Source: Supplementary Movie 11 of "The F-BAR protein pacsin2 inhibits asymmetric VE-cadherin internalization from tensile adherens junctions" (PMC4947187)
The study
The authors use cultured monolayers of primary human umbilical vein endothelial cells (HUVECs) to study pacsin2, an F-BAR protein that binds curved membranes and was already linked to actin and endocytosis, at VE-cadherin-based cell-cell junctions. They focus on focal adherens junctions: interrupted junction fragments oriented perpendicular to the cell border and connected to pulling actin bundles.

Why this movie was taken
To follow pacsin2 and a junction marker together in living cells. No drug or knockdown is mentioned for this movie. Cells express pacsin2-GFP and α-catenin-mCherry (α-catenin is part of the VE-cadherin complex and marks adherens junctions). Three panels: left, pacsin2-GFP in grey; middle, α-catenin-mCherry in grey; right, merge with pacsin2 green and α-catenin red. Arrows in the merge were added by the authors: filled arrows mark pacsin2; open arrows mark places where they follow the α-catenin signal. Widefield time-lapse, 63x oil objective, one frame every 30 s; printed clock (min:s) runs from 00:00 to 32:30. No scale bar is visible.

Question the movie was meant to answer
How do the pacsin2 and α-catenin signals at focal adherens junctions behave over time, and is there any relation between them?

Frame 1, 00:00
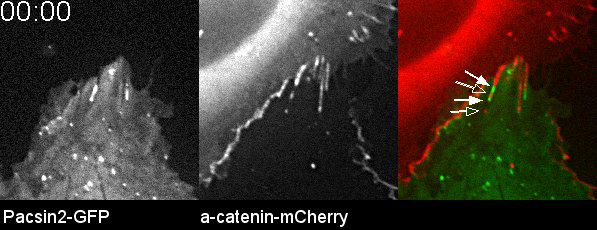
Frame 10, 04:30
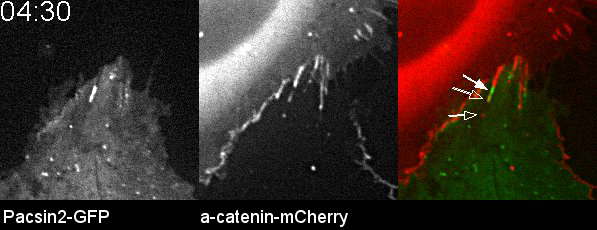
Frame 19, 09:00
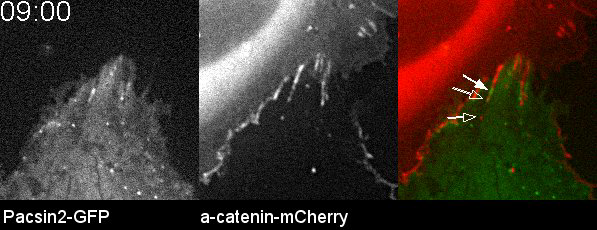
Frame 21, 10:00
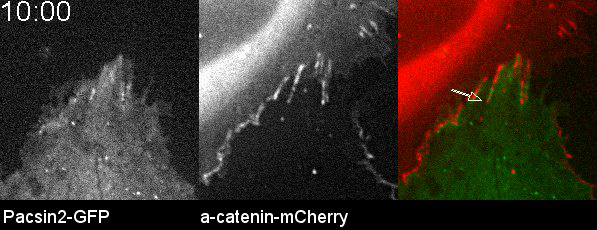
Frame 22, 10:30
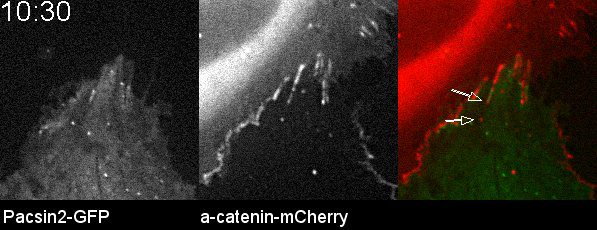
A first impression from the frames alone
The pacsin2 coat sits near the point where adhesion pieces diverge, and returns to almost the same place after a bare interval. Read by eye, the arrowed finger about doubles in length. Its inner α-catenin pieces move into the pacsin2 cell from about 08:00. Its outer segment stays put until about 16:30, then shifts toward the neighbour. The pacsin2 bars of the first episode (to about 09:00) and the second (from about 23:00) lie at almost the same position along the axis, between the pieces moving apart. At the tip, the 12:00–16:30 bar also spans an apex piece moving outward and an inner segment moving inward. Inference: the coat marks membrane being drawn out at the zone of greatest local extension, so it may follow strain rather than the presence or absence of α-catenin. Counter-evidence: the first bar is present while the pieces barely move, and the first coat is lost during the fastest inward motion. Stretch rate alone therefore does not explain it.

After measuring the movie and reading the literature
Pacsin2 coats one cell-contact finger twice
On one finger-shaped contact between two blood-vessel cells, the membrane-curvature protein pacsin2 appeared twice at nearly the same place in the image, but neither how fast the finger was lengthening nor how little adhesion protein was present fully explained when it came and went.

The needed tests first. Whether coats follow stretch requires many fingers, a membrane label and a tension readout; none is available here. The test that could be run, coat against local extension rate, came out against the idea.

What is seen: on the arrowed finger pacsin2 forms a bar, vanishes and forms again. Midpoints are 5-7 px apart, with about 1 px drift in that direction. This return was found on 1 of 6 fingers with kymographs; on the tip and right-hand fingers later coats lie elsewhere, by eye. Relative to inner piece C the two bars differ by over 20 px. Between episodes a fragment left the outer segment and crossed the site, so the second bar covers a newly opened stretch.

Coats clearly between parting alpha-catenin pieces account for 2 of 11 episodes, with one partial. Rate does not explain them. The coat is strongest at the slowest lengthening (0.19 px/frame), fades as it rises to 0.72, and is absent and then returns at an unchanged 0.70. In Supplementary Movie 5 one finger repeats the geometry, but its coat grows as separation slows from 0.93 to 0.22; another coated finger shows no such divergence. Gap length tracks that coat (0.96, frames 92-124), partly by construction, yet the coat collapses from 33.6 to 8.6 by frame 128 with the gap unchanged.

Alpha-catenin at the site is lower around coats (0.24-0.38 and 0.25-0.28) than in the bare interval (0.46-0.55), and thins shortly before the second coat. This is one finger, in a zone chosen afterwards, with a modest correlation (-0.33). Frames 45-52 are thin in alpha-catenin but almost bare of coat, and other coats overlap alpha-catenin. The second bar also starts 11-15 px inward of the outer segment's half-maximum edge.

The best account, at about 0.5, is the published trailing-end behaviour, with alpha-catenin thinning as a favouring condition. Cause and mechanism are untested. The source paper states the trailing-end rule, shows both bars in Fig. 8a and says cover is not continuous. The nearest later paper, PMC13404086, reports PACSIN2 on lengthening or static junctions, reaching beyond VE-cadherin and falling as internalisation begins. PMC8110786 finds it arriving after p120 leaves. The R50D mutant movie shows no clear bright bars by eye. What is left as new is one re-coated finger and a negative rate test.

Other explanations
1. Extension rate recruits pacsin2. For: 2 of 11 episodes clearly lie between parting pieces, 1 partly; coat change versus rate is weakly positive (rho 0.20, p 0.1). Against: strongest coat at slowest extension; equal rate (about 0.70) in bare and coated intervals; S5 coat grows while separation slows from 0.93 to 0.22 px/frame, rho -0.64; S5 long-finger pieces move together while coated. Likelihood 0.05.
2. Accumulated drawn-out membrane. For: S5 gap length versus coat rho 0.96 over frames 92-124; second-bar growth. Against: partly automatic, since the coat was summed over the gap, and both trend; excluded from that correlation, S5 coat falls from 33.6 to 8.6 between frames 125 and 128 with the gap unchanged at 28 px; the first main coat is on the finger at its shortest; 13 min of fast extension (frames 18-44) brought no coat. Likelihood 0.1.
3. Authors' reading: the coat restrains internalisation and its loss releases it. For: piece C speeds up from -0.03 to 0.80 px/frame as the first coat fades. Against: one event, order of cause not tested, pieces stay in line with the finger and may still be junction. It explains consequences rather than position. Likelihood 0.15.
4. Unmeasured local signal (actin, PIP2, endocytic partners such as SNX9) sets the timing. Nothing here tests it. Likelihood 0.15.
5. Drift, bleaching, focus or display. Against: small y drift, normalised signals, neighbouring fingers change independently. Likelihood 0.05.

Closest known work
Nearest: PMC13404086 (opened). Same: PACSIN2 at trailing ends (65% of junctions scored), reaching beyond VE-cadherin, on lengthening or static junctions, dropping as VE-cadherin internalises. It also defines a 'mid' class that connects seemingly separate VE-cadherin structures, which is the geometry seen here. Left as new: a second coat at nearly the same image position on one finger, and a local extension-rate test that came out negative.
PMC8110786 (opened): PACSIN2 arrives after p120 leaves VE-cadherin, resembling alpha-catenin thinning before the second bar; differs in marker and has no second coat in passages read.
PMC4947187 (source, opened): trailing-end rule, speed correlation, discontinuous cover, both bars visible in Fig. 8a.
PMC4455092, PMC8589976: abstracts in search only, not opened; general BAR-protein and membrane mechanics.

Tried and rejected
Extension rate as driver at zero lag and ±4 to ±16 frames: negative or near zero. Coat change versus rate: weak, rho 0.20, p 0.1. Fixed position relative to inner pieces: rejected. Constant contact with the outer segment's inner edge: rejected at onset of the second bar. Gap length as a full account: contradicted by S5 frame 128. Alpha-catenin exclusion as a full account: rejected by overlap elsewhere and by the depleted but nearly bare frames 45-52. Y drift as cause: not supported. S7 kymograph: misaligned, unused. Not run: membrane label, tension sensor, acute drug (not possible here); Y-27632 movie S3 not opened; no chance model for position recurrence.

